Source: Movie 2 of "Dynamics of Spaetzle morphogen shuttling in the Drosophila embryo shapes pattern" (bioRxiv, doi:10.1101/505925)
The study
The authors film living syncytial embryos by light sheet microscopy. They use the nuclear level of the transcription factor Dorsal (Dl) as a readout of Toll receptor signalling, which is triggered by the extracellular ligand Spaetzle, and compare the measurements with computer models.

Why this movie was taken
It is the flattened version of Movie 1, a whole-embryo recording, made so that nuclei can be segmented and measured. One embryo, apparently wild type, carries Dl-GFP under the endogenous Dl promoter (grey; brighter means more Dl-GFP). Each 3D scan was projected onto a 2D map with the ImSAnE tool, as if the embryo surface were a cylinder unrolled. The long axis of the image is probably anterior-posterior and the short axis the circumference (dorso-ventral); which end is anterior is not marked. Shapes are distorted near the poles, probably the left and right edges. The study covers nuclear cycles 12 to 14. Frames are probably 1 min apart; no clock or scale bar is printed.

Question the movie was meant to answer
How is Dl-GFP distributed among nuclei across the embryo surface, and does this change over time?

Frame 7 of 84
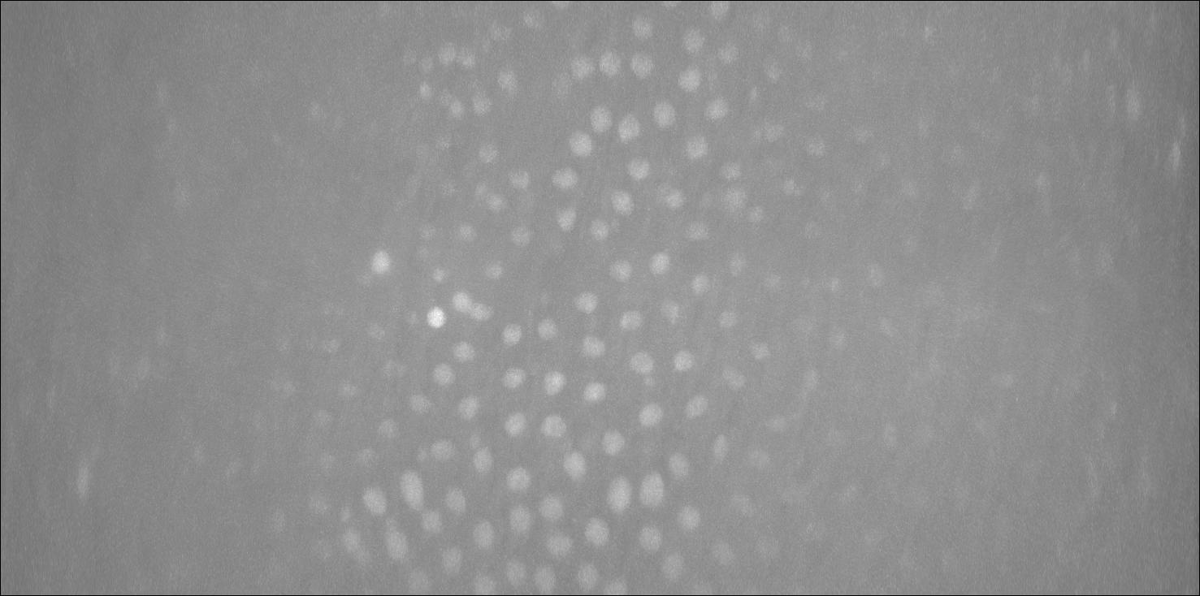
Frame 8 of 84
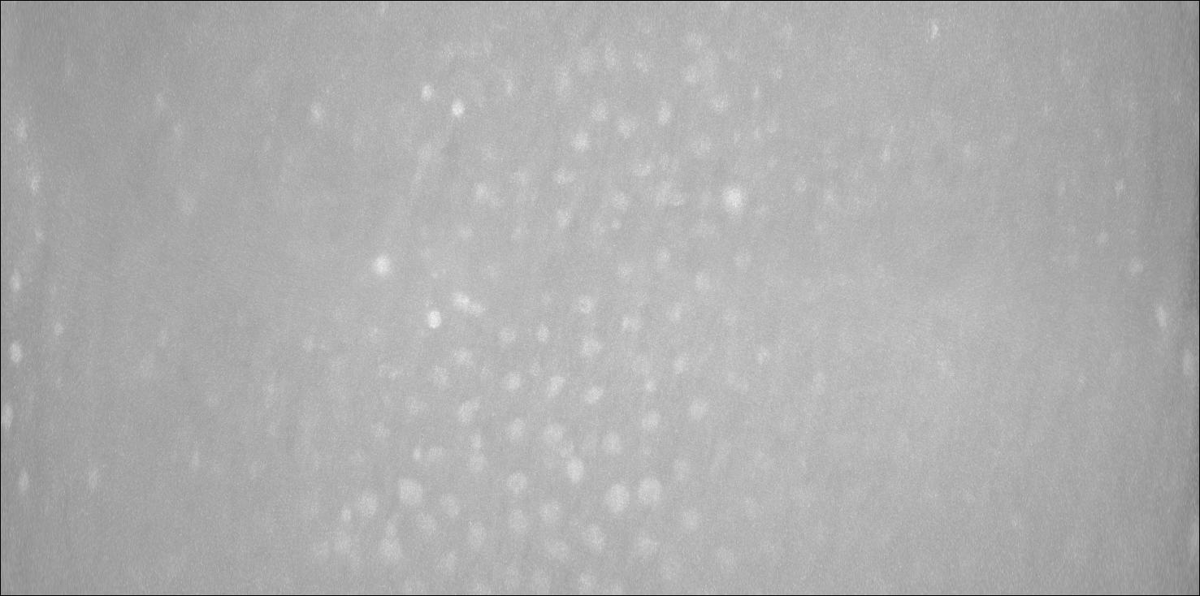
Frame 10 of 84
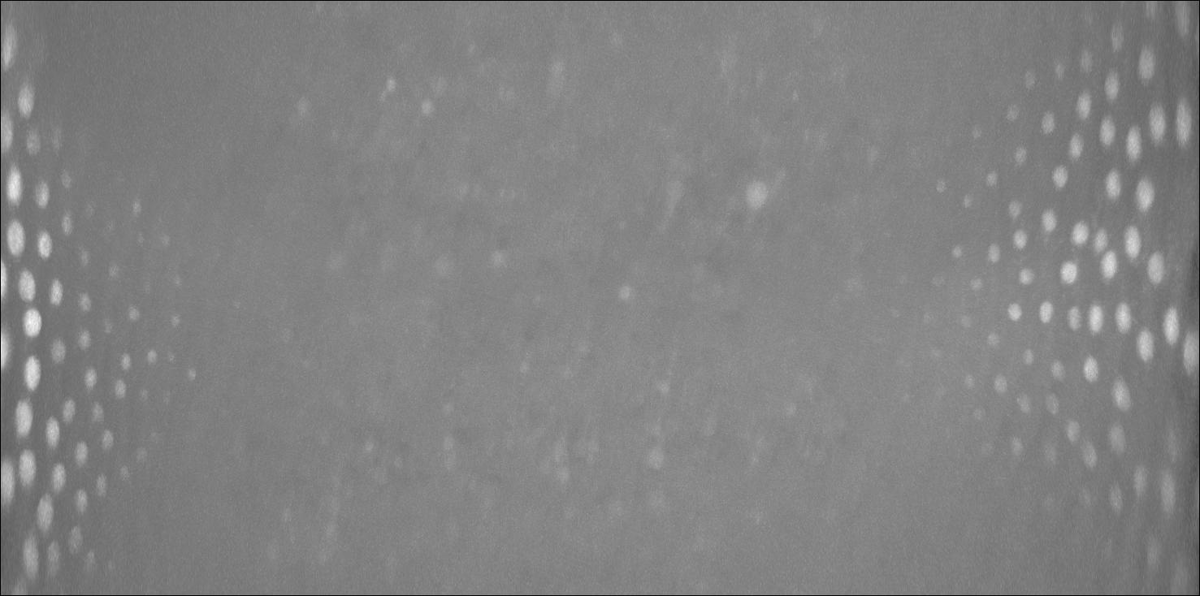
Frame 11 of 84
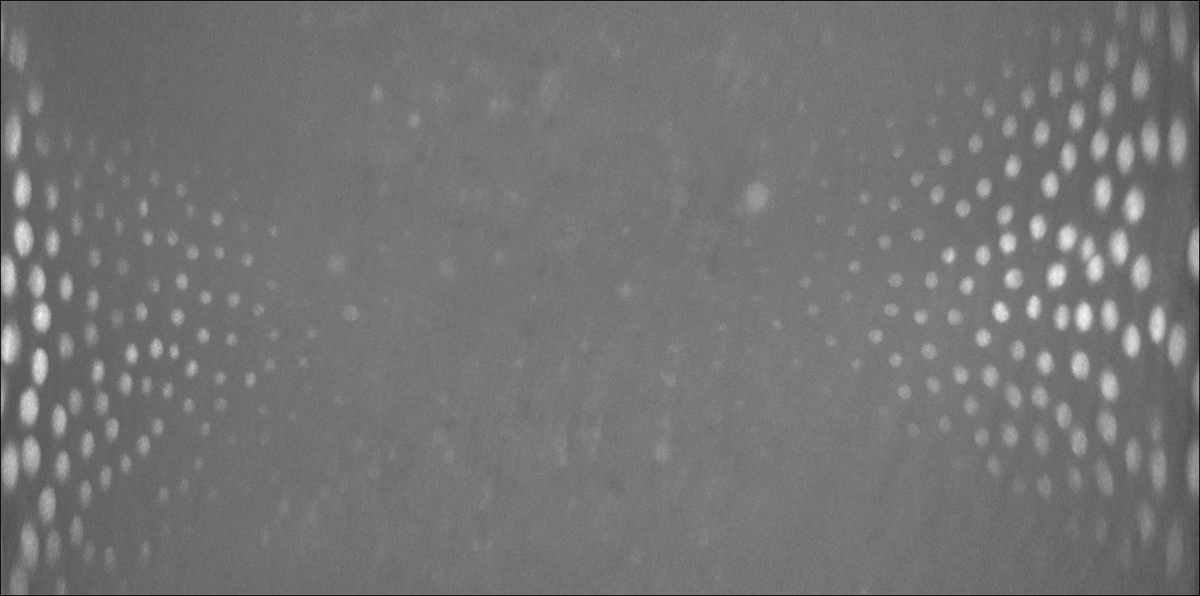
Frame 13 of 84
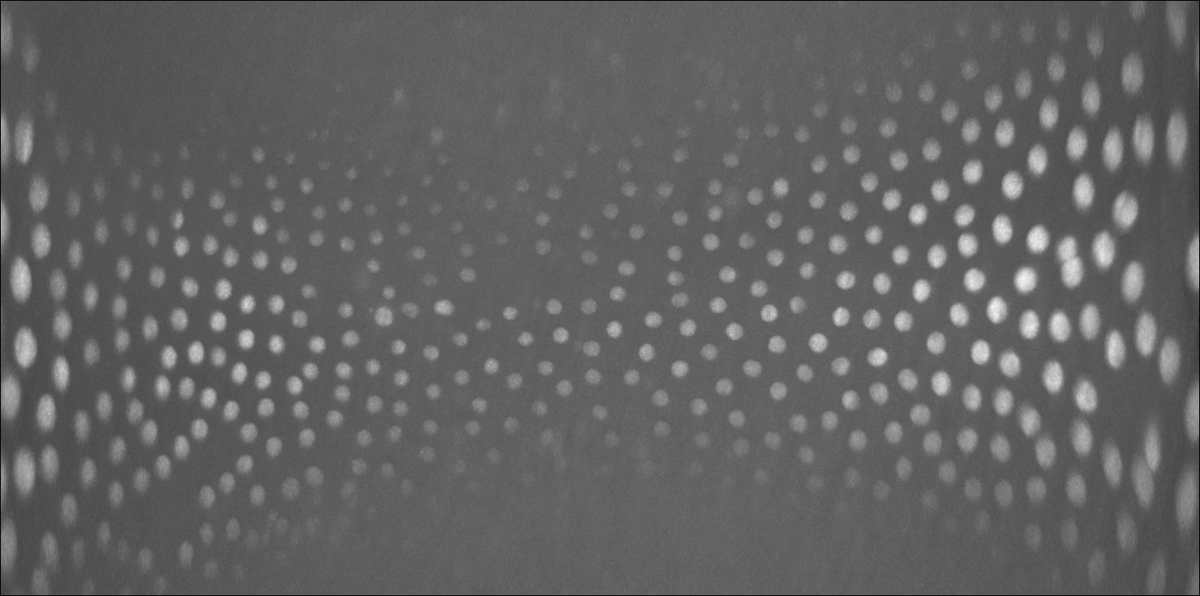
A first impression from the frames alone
One midline site is late to lose Dl in three successive mitoses, not two. Seen: a nucleus in a tight cluster, next to a nearly touching pair, stays bright in frames 7-8. Two nuclei stay bright at nearly the same map position in frames 21-24, and four at frames 40-43. The notes link only the last two events. Inference: the series 1, 2, 4 is what a single dividing lineage would give, with the delay arising before or during the first visible cycle. In frames 3-5 the nucleus that later lags seems to be a small, dim member of the cluster, so a poor earlier division or near-collision could be the origin. Lineage is not tracked through mitosis, and nuclei shift at each division. A defective patch of cortex could also act on whichever nuclei lie there.

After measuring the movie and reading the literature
Oversized fly nuclei divide late twice running
In one fly embryo whose nuclei normally divide together in a wave, two oversized nuclei lose the Dorsal protein late at one division, and four oversized nuclei at the same place, probably their daughters, lose it about two minutes late at the next, which would fit an earlier faulty division that left them with extra DNA.

Two tests the lineage claim needs could not be run: DNA content, and tracking through the 2-3 frames when Dorsal-GFP is dark. A third came out against the first reader: the 1,2,4 count does not hold. At the first mitosis two nuclei lag, a small one with a satellite spot and one of a touching pair, and neither is oversized. The small one probably becomes a single body that sinks from the layer. Registration across that blackout is ambiguous, so the founder is unknown.

The lag itself is real in three of three mitoses. Before each mitosis nuclei lose Dorsal in a wave. At the third, four of four late nuclei reach half loss at frames 41.3-41.8, against a median of 39.3 in 63 neighbours, the latest at 39.9. At the second, two reach it at 22.4 and 21.0 against 20.15, though one neighbour is equally late. The authors' raw plot shows the same outliers.

From the second mitosis to the third the link is good. The four nuclei lie as two pairs, centred about 3 px from where the two should have divided.

The new fact is size. Both late nuclei, then all four, are oversized in interphase, by 1.3-1.5 and 1.2-1.5 times in area, already within the first minutes after forming. Across the central field 4 of 7 late nuclei at the second mitosis and 9 of 14 at the third are among only 8 of 215 and 11 of 389 oversized ones. The link survives removal of the midline site (2 of 5, 5 of 10) and every threshold tried. There are exceptions both ways, no correlation over ordinary nuclei, and the late nuclei sit in about four clusters, so the p values flatter it. Sparse surroundings are not the cause: 2 of 87 normal-sized nuclei in open surroundings were late. Two other sites behave alike and a third weakly.

The best reading is that faulty divisions or collisions made enlarged, perhaps polyploid, nuclei that survive and are late again. That cause is inferred. A defective cortex remains possible as the original fault.

The text and figures read (Figs 1, 2, S1) do not report this, and the Methods discard time points between cycles. The nearest paper, PMC5374399, shows collision-made, DNA-scaled large nuclei in haploid mutants, without a syncytial delay in the passages read. What is left as new is an enlarged group with late likely daughters in one apparently wild-type embryo. Histone imaging at 10 s would decide.

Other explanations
1) Single lineage 1-2-4 founded by A (first reader): 0.12. For: the rough counts. Against: two laggards at first, and A probably ends in a sinking body. Not excluded: no tracking through the first blackout.
2) Defective cortex or local cytoplasm: 0.17. For: recurs at fixed map places, nuclei lost there. Against: at the third mitosis 63 of 63 measured neighbours lose Dl before all four. No cortical marker, so it could still be the original cause.
3) Low local crowding giving large nuclei and altered timing: 0.03. For: three of the four have open surroundings (80th-98th percentile). Against: the fourth is at the 43rd and the pair at the 60th-68th; normal-sized nuclei in open surroundings were late in only 2 of 87.
4) Slow Dl exit with normal mitosis: 0.05 to 0.1, overlapping the others. Late nuclei look clumped or elongated in f21-23 and f41-43, suggesting late division, but there is no chromosome or envelope marker.
5) Projection, scaling or saturation artefact: under 0.03; the neighbours share the same projection and frames.

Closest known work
PMC5374399 (passages read), nearest: in maternal-haploid mutants, mitotic chromosomes of neighbours collide, giving larger nuclei that persist, volume proportional to DNA. Same: enlarged nuclei surviving syncytial mitoses. Differs: mutant, histone marker, no syncytial delay in the passages read ('synchronized nuclei of different karyotypes'), and no collisions in 1015 wild-type nuclei.
PMC3566930 (passages read): mof heterozygotes, asynchrony, large abnormal nuclei, fallout; fixed, no lineage.
PMC13197460 (passages read): delayed telophase precedes loss of sister nuclei at all temperatures tested; those nuclei are lost, not carried on.
PMC10153138 (passages read): spindle collisions and fallout after Btsz loss.
PMC12678481 (passages read): regional nuclear density alters cell-cycle state in shackleton mutants; regions, not single nuclei.
Sullivan and colleagues on delayed anaphase in individual nuclei is recalled from memory, not found or opened.
Left as new: enlarged nuclei in an apparently wild-type embryo, followed by enlarged and late likely daughters.

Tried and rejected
Registration across the first blackout gave no unique shift (0.23 v 0.21), so that link is left open; across the second it did (0.51 v 0.29). First segmentation failed on an image edge and was rerun. Size against lateness over all nuclei: null (rho 0.03-0.15). Late detections include non-nuclear or sinking objects: the deep blob (381,262), the small spot (755,158) and the sinking body (399,306). The first-to-second co-location test (p=0.053) includes the deep blob. An earlier statement that gap borders are normally timed elsewhere was unmeasured; it is replaced by the crowding test. An earlier statement that the four were no brighter beforehand is corrected: one of them was (1.20x in f36, 1.32x in f38). The fate of the late nuclei after the third mitosis was not measured.

